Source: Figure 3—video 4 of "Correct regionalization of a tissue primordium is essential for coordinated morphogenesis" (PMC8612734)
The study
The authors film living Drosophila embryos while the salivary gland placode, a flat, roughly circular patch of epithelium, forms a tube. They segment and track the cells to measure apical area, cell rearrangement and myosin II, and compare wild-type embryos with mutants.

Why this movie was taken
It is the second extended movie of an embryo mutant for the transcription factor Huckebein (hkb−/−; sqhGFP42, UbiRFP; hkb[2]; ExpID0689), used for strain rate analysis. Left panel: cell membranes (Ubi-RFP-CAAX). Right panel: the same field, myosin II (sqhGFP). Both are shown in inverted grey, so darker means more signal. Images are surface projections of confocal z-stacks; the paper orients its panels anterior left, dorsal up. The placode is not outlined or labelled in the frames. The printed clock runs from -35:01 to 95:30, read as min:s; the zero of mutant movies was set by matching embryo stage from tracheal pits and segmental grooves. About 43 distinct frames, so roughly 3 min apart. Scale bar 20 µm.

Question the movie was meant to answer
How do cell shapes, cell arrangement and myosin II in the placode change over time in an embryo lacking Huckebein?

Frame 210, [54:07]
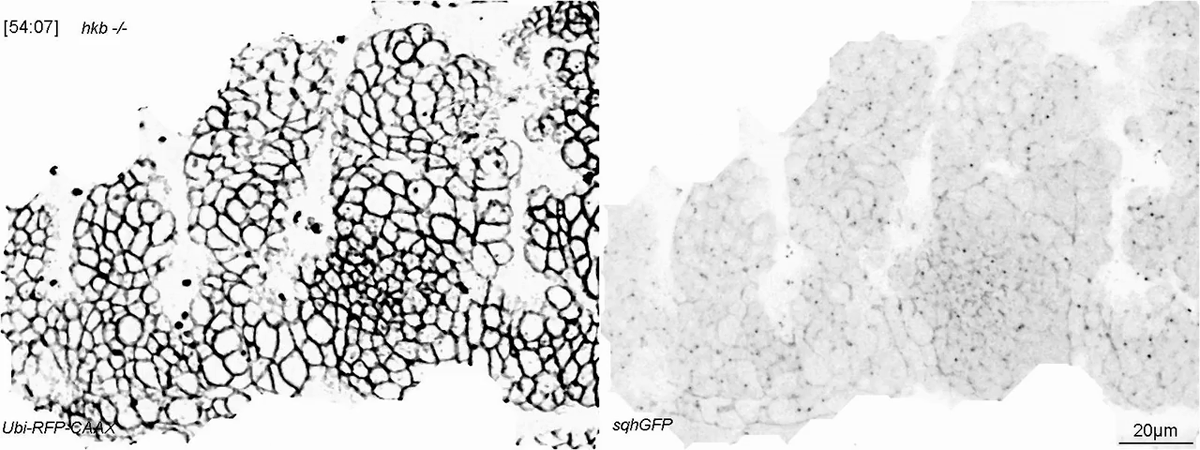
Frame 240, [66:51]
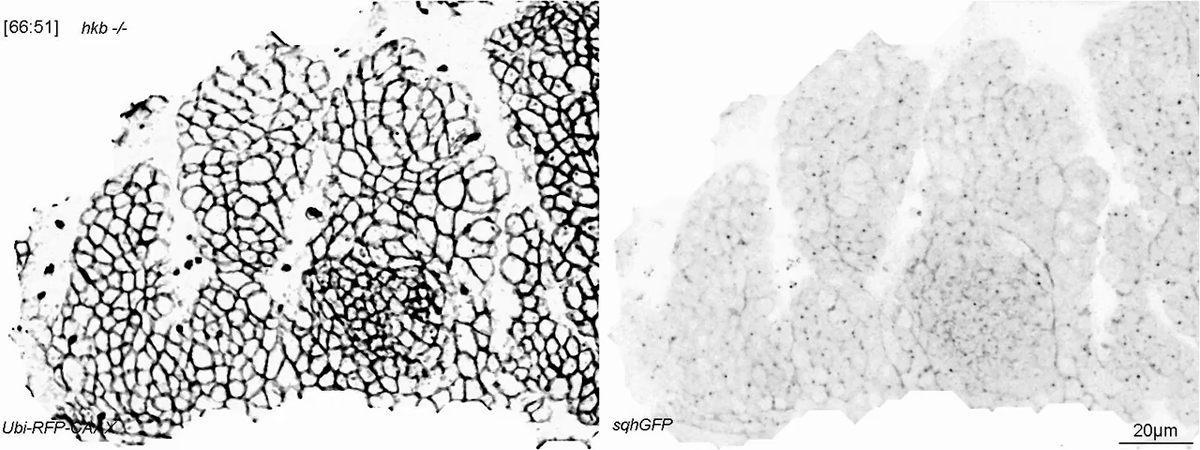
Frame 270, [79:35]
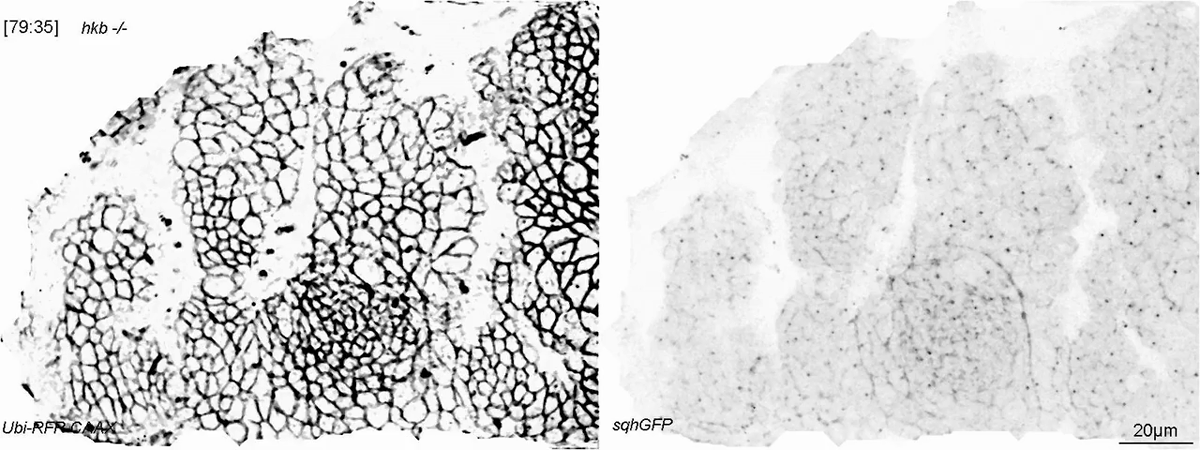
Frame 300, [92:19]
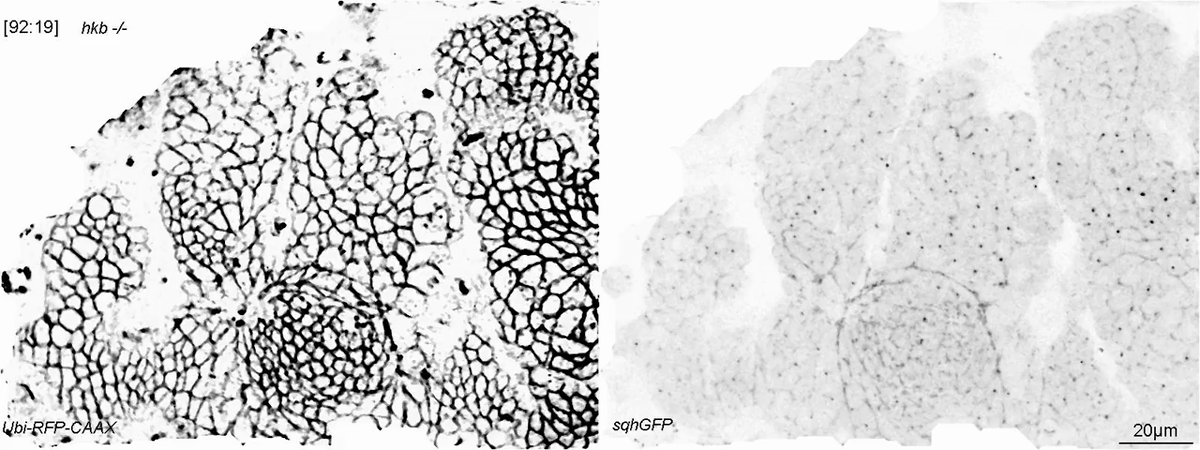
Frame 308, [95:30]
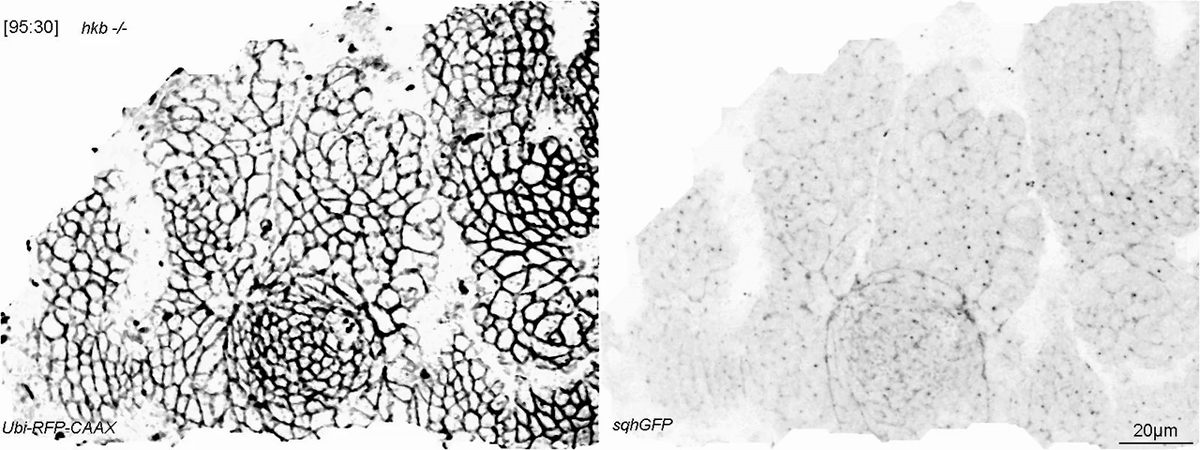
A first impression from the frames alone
Late cluster of tiny apices at the wild-type pit corner does not persist, and granules later collect in the same quadrant. Seen: a tight dark cluster of tiny apices at 63:40-66:51, a blurred area around 73 min, then dense membrane granules in the dorsal-posterior disc from 89:08 to the end. Established: earlier work reports gland-cell death in hkb mutants (PMC10869137, as cited in the notes). Inference: the corner may keep a delayed constriction programme that fails, or the shrunken cells may be dying or delaminating and the granules may be their remains. That would separate loss of constriction from loss of the cells that should constrict. The identity of cells across the blurred interval is not followed.

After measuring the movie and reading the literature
Corner cluster sits beside a late pit
In one fly embryo lacking Huckebein, tiny cell tops that briefly cluster at one corner of the gland disc lie beside a late hollow that the authors had already marked; small dark granules gather near it more often than in wild-type pits, but nothing in the clip shows whether the clustered cells sank, relaxed or died.

What cannot be tested comes first. The fate of the corner cells is not readable from this clip: images are about 3 min apart, matching across the blur is poor, and there is no depth or death label.

A wild-type salivary gland placode sinks first at its dorsal-posterior corner. Without Huckebein, constriction is late and more central. In this mutant embryo a knot of very small apices is visible near that corner in two images, 63:40 and 66:51. The centre of the disc has apices as small, and the dorsal-anterior part is close, so this is one end of a wider constricting field. The knot then disappears, although small apices remain in the quadrant to the end.

The blur that follows has a likely explanation. At 70:02 a patch beside the knot turns pale in both channels and is the palest myosin spot in the disc. The authors show this frame in Figure 3-figure supplement 2K and draw an 'enlarged invagination' about 6 px away. At 95:30 they draw a crescent reaching the dorsal-posterior rim, and the text describes such a collapse. A surface projection loses outlines over a hollow. Against this, the patch carried forward by drift is not steadily pale, and the knot lies about 5 um from the patch, so its cells are not shown to have gone in.

The granules are real but few: two or three bodies at the end. Specks are present at the drifted spot in 9 of 9 images from 70:02, 12 in all, against 1, 3 and 1 at mirror positions; this is the top 3% of disc positions, or the top 8% with a looser threshold. They therefore do not first appear at 89 min. I first took them for debris such as wild-type pits contain. The matched count went against that: 1 of 60 wild-type images, or 5 of 60 with the looser threshold. The other hkb movie shows no such excess, 1 of 13 images. So a granule excess exists in one embryo, and its cause is open.

Cell death is a serious possibility. PMC10869137 reports 29 of 72 small-apex hkb cells caspase-positive and rescue of pit position when death is blocked, without significant quadrant bias in nulls. The source paper calls death negligible. This clip cannot settle that.

Verdict: cluster and granules seen, death untested, the late pit already drawn in the source, and the death argument already published. Low interest.

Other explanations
1) Some cluster or neighbouring cells die and leave the granules: about 25%. FOR: the granule excess over wild-type pits; PMC10869137 finds 29 of 72 small-apex hkb cells caspase-positive in fixed placodes. AGAINST: 0 cells were seen to fragment; no DP excess in the other hkb movie; that study finds no significant quadrant bias in nulls; no caspase label here. It is compatible with rival-free sinking, since both could happen. 2) The cluster cells relax and stay in the sheet: about 10%. FOR: cells near x 425-440 look wider by f250, and small apices stay in the quadrant. AGAINST: cannot be tracked. 3) Pure focus loss without a hollow: under 5%; localised in both channels and matched to the authors' mark. 4) Granules are loose debris from elsewhere caught in the hollow: cannot be separated from (1) without depth; dark bodies of the same kind lie in the segmental grooves of this embryo.

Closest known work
PMC8612734 (source, opened): same movie, same late pit and crescent; left over are the brief corner knot and the granules. PMC10869137 (opened): nearest paper for the interpretation. hkb mutant gland cells die at stages 11-12; small-apex cells are often caspase-positive; blocking death restores dorsal-posterior small apices and pit position. It already contains the argument that loss of cells contributes to the misplaced pit. It is fixed tissue and reports no significant quadrant bias in nulls. What is left as new is only a live, single-embryo granule excess at the late pit. PMC5338918 and PMC6089598 were seen in search and not opened.

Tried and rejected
Claim that wild-type pits hold similar granules: made from stills, withdrawn after matched counts gave 1-5 of 60 images. Solid-blob detector: picks junctions and misses late granules. Patch tracking across the blur: too poor to give identity. Automatic wild-type pit finder: jumped between background gaps, discarded. Palest-spot SD as proof of a hollow: not specific, and the carried spot is not steadily pale. Quadrant totals of specks in the main movie, f250-f310, DP 26 against 11-15 elsewhere (my sum of), only a modest excess.

